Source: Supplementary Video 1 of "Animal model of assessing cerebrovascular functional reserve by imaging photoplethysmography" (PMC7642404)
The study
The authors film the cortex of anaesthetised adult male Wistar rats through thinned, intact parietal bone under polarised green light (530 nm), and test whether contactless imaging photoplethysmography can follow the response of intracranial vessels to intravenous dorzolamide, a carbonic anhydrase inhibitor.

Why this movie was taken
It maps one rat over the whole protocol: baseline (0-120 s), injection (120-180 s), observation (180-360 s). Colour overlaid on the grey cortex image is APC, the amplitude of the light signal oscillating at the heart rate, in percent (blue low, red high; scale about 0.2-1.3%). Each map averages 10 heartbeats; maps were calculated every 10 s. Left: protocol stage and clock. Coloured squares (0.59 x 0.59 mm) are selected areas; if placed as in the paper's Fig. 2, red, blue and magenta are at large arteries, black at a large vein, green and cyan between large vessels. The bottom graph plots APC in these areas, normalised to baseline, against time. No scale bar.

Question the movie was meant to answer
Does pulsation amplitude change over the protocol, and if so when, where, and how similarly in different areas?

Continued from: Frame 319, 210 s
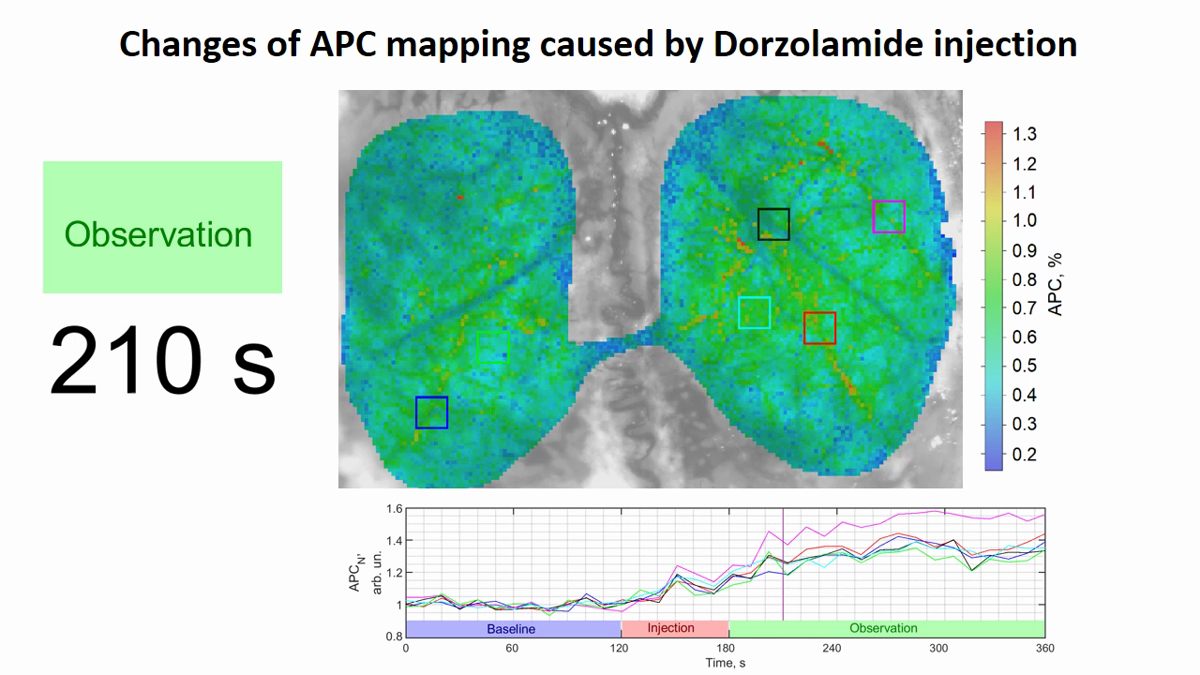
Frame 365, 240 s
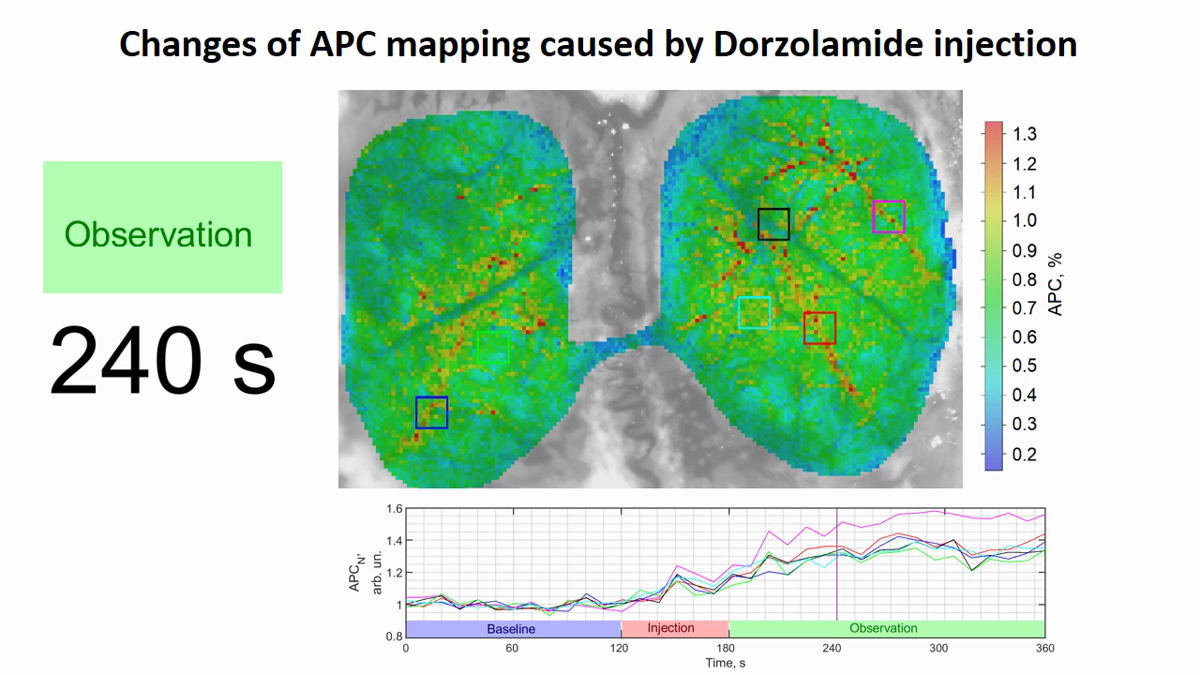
The cortical vessels reach their strongest pulsation so far, one minute after the injection ended, so the response is still deepening. It grows unevenly: the map strengthens at 220 s, changes little at 230 s and steps up at 240 s to about 50% above baseline. Probable pial arteries now average about 1.0%, with many spots at 1.2-1.3% in both hemispheres, and much of the cortex between them reaches about 0.5-0.8%, above any resting crest. Probably each step is a short swing riding on falling arteriolar tone. In newborn pigs, high CO2 dilates pial arterioles by opening potassium channels [PMC4246596], which would lower calcium entry into the muscle. A direct action is also possible: dorzolamide relaxes isolated retinal arteries even with CO2 and pH held steady [PMC10859760].

The broad oblique vessels now stand out as weakly pulsing strips because the cortex beside them gains more than they do, which supports their being veins. The magenta trace still leads, at about 1.5, with blue now among most others near 1.3, so its earlier lag was not lasting. The map again shows no magenta lead. The traces rise less than the map, and higher systemic pulse pressure remains possible.

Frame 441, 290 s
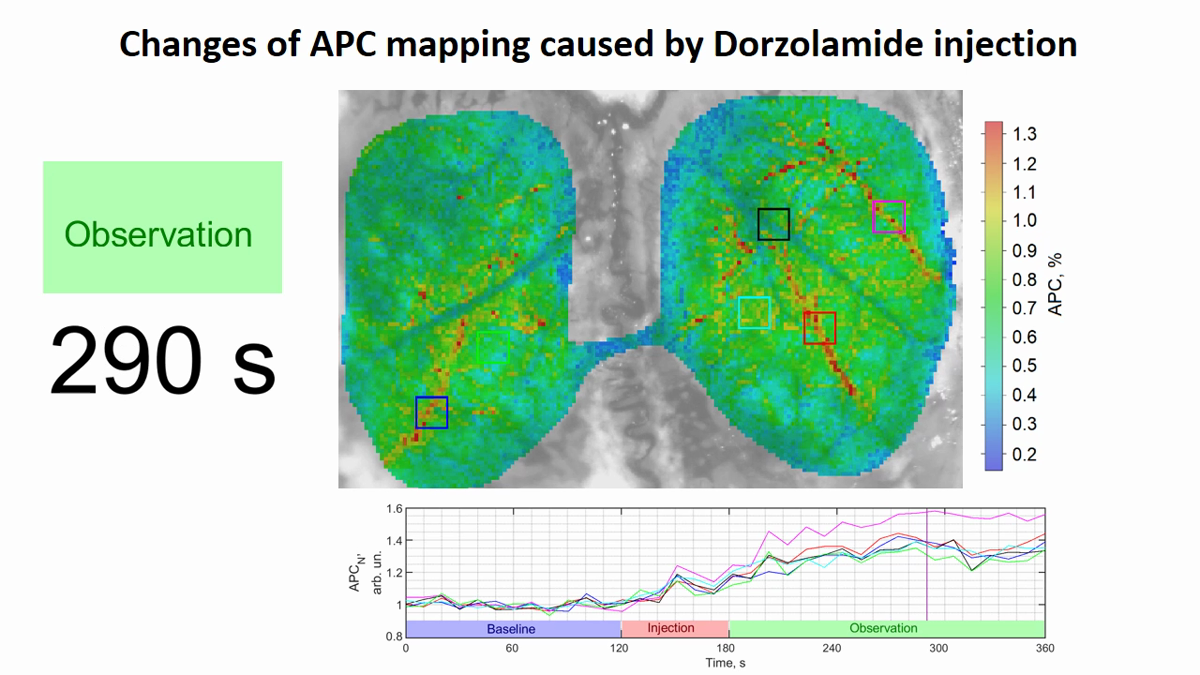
The cortical vessels level off at a high pulsation, about 100 s after the injection ended. The traces dip slightly at 250 s and climb to about 1.35-1.45 by 270-280 s in most areas. They then ease by 290 s, while magenta flattens near 1.57. Probably CO2 retention and arteriolar relaxation are approaching a new steady state, but this does not show that the vessels have used up their whole dilator reserve.

The gain now concentrates in the arteries. From 250-260 s the branches through the red, blue and magenta areas fill in as nearly continuous lines, many spots reaching 1.2-1.3%, the top of the scale. By 290 s the cortex between them has slipped to about 0.5-0.7%, below its 240 s level but still above rest. The green area, between large vessels, has the lowest trace, near 1.3. Uneven gain suggests arterial walls yielding more, rather than a uniform optical change, though raised pulse pressure could contribute.

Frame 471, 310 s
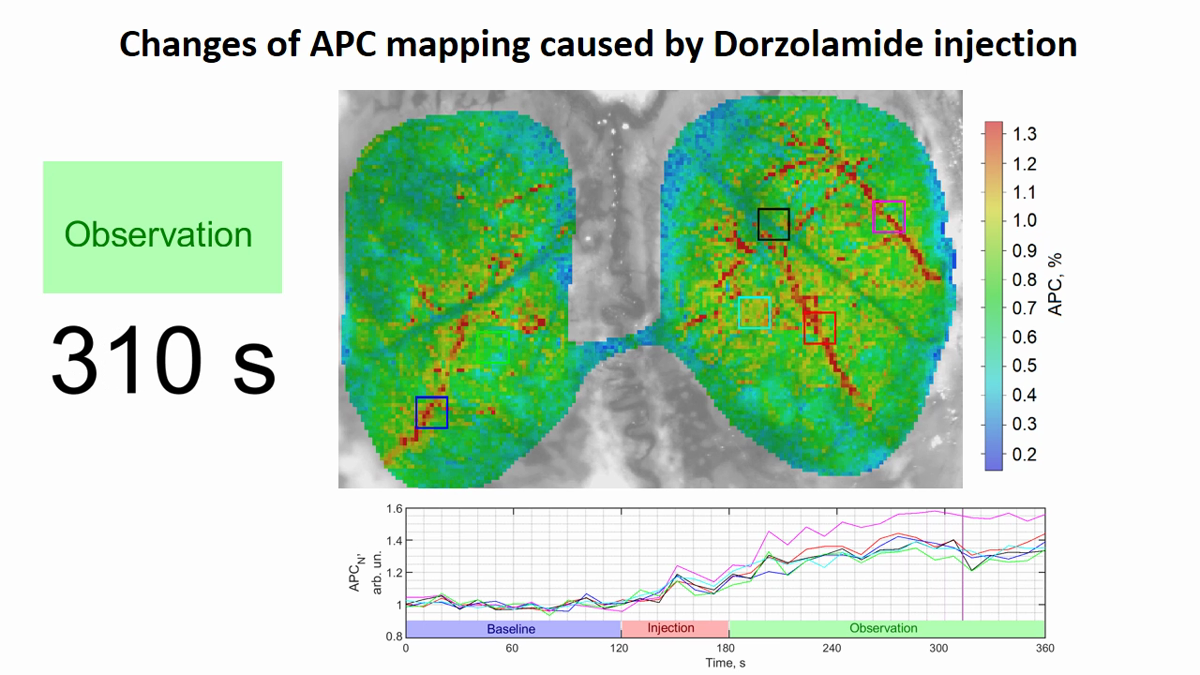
The cortical vessels keep pulsing strongly on their plateau, and an upswing now carries the map to its strongest pulsation so far. Little changes at 300 s; by 310 s both hemispheres step up together by about a tenth. The probable pial arteries through the red, blue and magenta areas form almost unbroken lines at the 1.3% top of the scale, so their true peak may be hidden, and finer side branches emerge. Much of the cortex between them returns to about 0.6-0.9%, so its slip at 290 s was a passing swing. Arteries and cortex rise in nearly the same proportion, so the arteries keep the larger share of the gain they held at 290 s.

The traces do not show a comparable jump: magenta stays near 1.55, most others near 1.3-1.4, and black and green fall soon afterwards. I therefore would not infer a new step of relaxation. Perhaps relaxed, more compliant walls turn ordinary pulse-pressure swings into larger volume swings, though pressure is not recorded. The broad oblique vessels still pulse less than the cortex beside them, as veins should.

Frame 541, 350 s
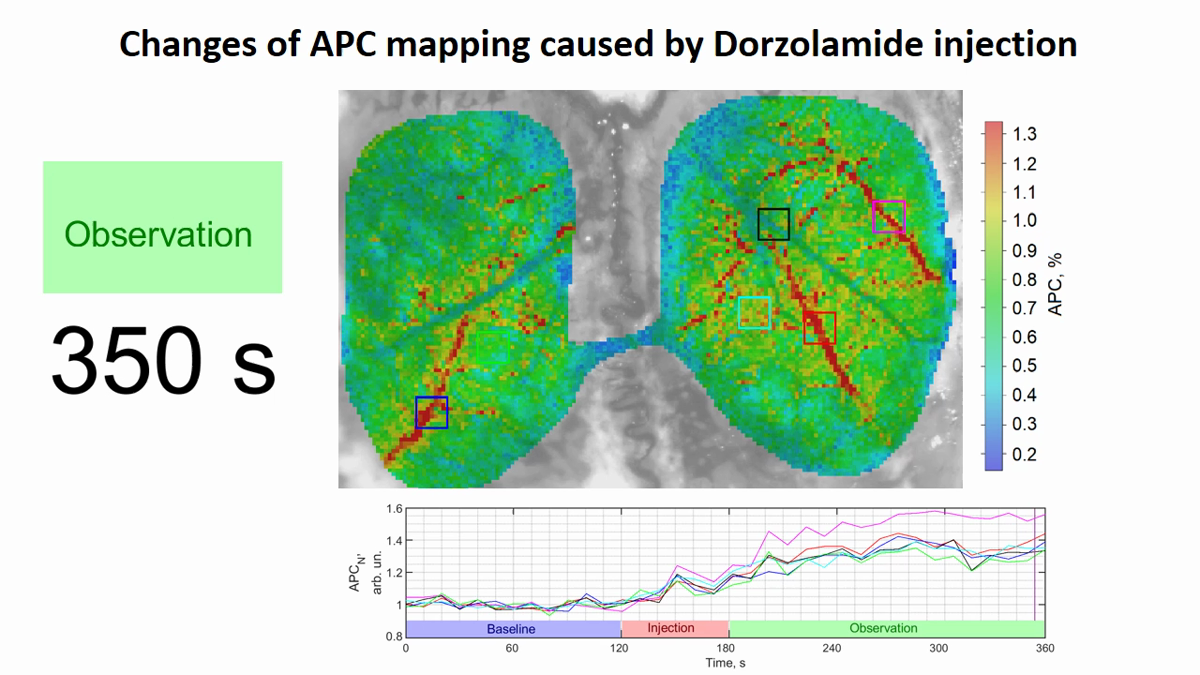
The cortical vessels keep their strong pulsation almost to the end of the protocol, 170 s after the injection ended, with no sign of returning to rest. Both hemispheres dip at 320-330 s, recover by 340 s to the strongest map so far, and hold close to it at 350 s. The probable pial arteries through the red, blue and magenta areas form their broadest continuous lines at the top of the scale at 340-350 s, while the cortex between them is no stronger than at 310 s. The arteries now pulse about 1.8 times as strongly as that cortex, against 1.3 times at rest, so the arterial share of the gain is still growing.

Broader lines probably mean that more of each arterial wall and its surroundings moves with the beat; APC does not measure vessel diameter. The traces recover to about 1.3-1.4, with magenta near 1.52, no higher than their earlier peaks, so the late gain appears only in the map.

Sustained CO2-driven relaxation remains the best explanation, but without pressure or a vehicle control here, higher pulse pressure cannot be excluded, and dilator reserve may remain.

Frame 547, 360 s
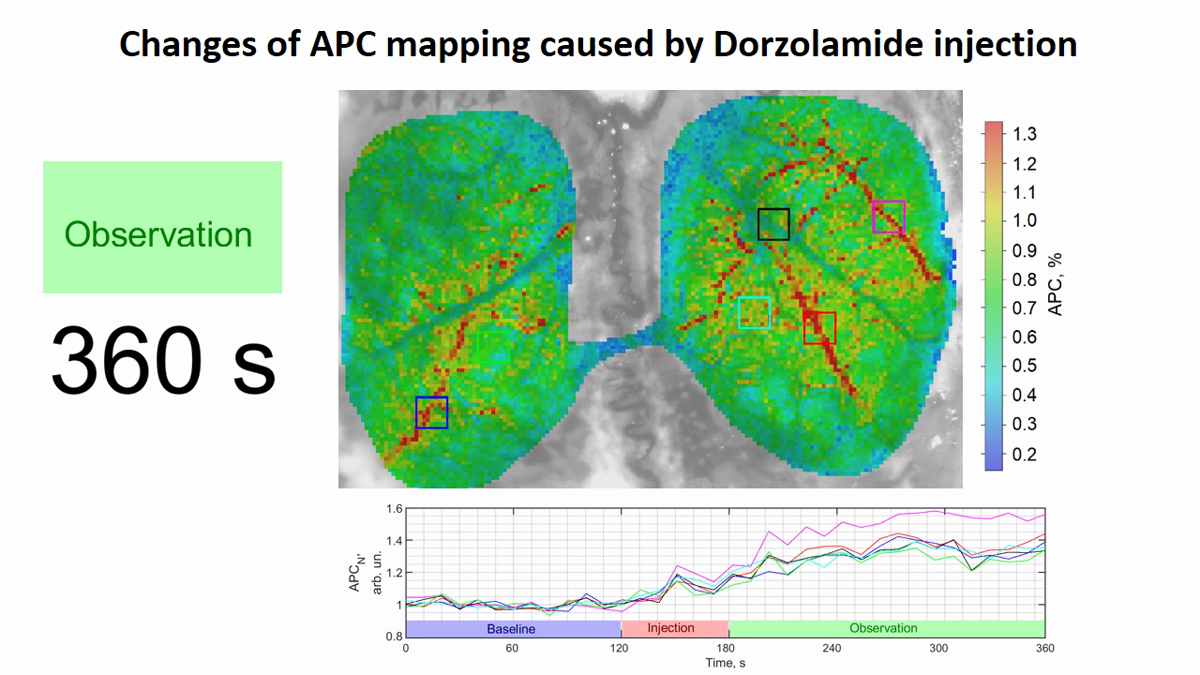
The cortical vessels end the protocol still pulsing strongly, 180 s after the injection ended, so recovery from dorzolamide lies beyond this recording. The probable arteries narrow from their broad 350 s lines to thinner, more broken ones, most clearly through the blue area, while the cortex between them holds. This last narrowing is a small swing: arteries still pulse about 1.7 times as strongly as the cortex, against 1.3 at rest, so the shift toward arteries persists. The traces edge up, to about 1.55 in magenta, 1.43 in red and 1.3-1.4 elsewhere, so the thinning is not evidence of constriction.

Over the protocol, the traces step up at 150 s, build until about 270-280 s and then hold at 30-55% above baseline. The map stays clearly above rest only from 180 s, climbs steeply to 240 s and gains again after 300 s. It roughly doubles in arteries and rises about 55% between them.

Sustained CO2 retention relaxing arteriolar muscle would probably produce this. Direct drug action on the wall, or autoregulatory relaxation if pressure fell, could contribute; in other anaesthetised rats APC usually rose as arterial pressure fell [PMC6863769]. One rat without recorded pressure or a vehicle control cannot separate these or show the remaining reserve.

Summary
Each heartbeat stretches the cortical arteries and changes the blood volume that absorbs green light. APC reports the size of that pulsation, which depends on pulse pressure and arterial wall compliance, but not flow or vessel diameter directly. From 0 to 120 s the resting vessels show only short swings, within several percent of baseline. At 150 s, 30 s into the injection, the traces jump to about 1.15-1.25, while the map barely exceeds its resting crests. After a partial fall by 160-170 s, both rise: the map stays above rest from 180 s, steps up steeply from 210 to 240 s, levels off, and gains again from 310 s. The traces climb until about 270-280 s and end at about 1.3-1.43 in most areas and 1.55 in magenta. In the map, probable pial arteries roughly double, to about 1.2% on average, the cortex between them rises by about 55% to near 0.7%, and the probable veins rise least. Dorzolamide probably causes CO2 retention that relaxes arteriolar muscle, so walls yield more to each beat, but the movie measures neither CO2 nor tone.

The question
Yes: pulsation amplitude changes, and for this rat the movie shows it clearly. Maps at 0 and 100 s show the resting state, 190 s the first rise that holds in the maps, 240 s the steep climb, and 290 and 360 s the sustained response. The rise spans both hemispheres and is strongest, in both absolute and relative terms, along probable arteries. The six areas share its general timing. How unequal they are depends on the readout: the traces gain 30-55%, largest in magenta, whereas the same squares in the map gain about 55-100%, with magenta no larger than red, blue or cyan. Onset is uncertain by tens of seconds, because the traces rise earlier than the maps. The top of the scale may hide arterial peaks. Whether CO2-driven relaxation, direct drug action or a pressure change drives the rise is unanswered, since neither pressure nor a vehicle control is shown.

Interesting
1. The arteries gain more than the cortex they feed: their pulsation goes from about 1.3 to 1.7 times that of the tissue between them. A uniform optical change would not do this; relaxed walls stretching more would. I am fairly sure of the difference, though clipping and the choice of arterial area affect its size, and less sure of the cause. Imaging vessel diameter alongside APC, in more rats, would test it. The extra gain of the magenta trace is less secure, because the maps do not show it.

2. The probable veins gain only about 30-55% while the cortex beside them gains about 70-75%, so they become visible as weaker strips only after the drug. Microvessels may still damp the pulse despite arteriolar relaxation. I am fairly sure of the contrast, less sure of the explanation, because overlying and neighbouring tissue mix into the signal. Two-photon imaging of pulsation from arteriole to venule would test it.

3. Both hemispheres strengthen and weaken together, at rest and after the drug. A shared swing in pulse pressure, perhaps linked to breathing, could cause this; a common measurement effect could too. Confidence in the cause is low. In other anaesthetised rats APC usually fell when arterial pressure rose and rose when it fell [PMC6863769], so a pressure drop with autoregulatory relaxation is also a candidate for the drug response. Simultaneous arterial pressure, breathing and blood or tissue CO2 recordings, with a vehicle injection, would separate these from local tone.

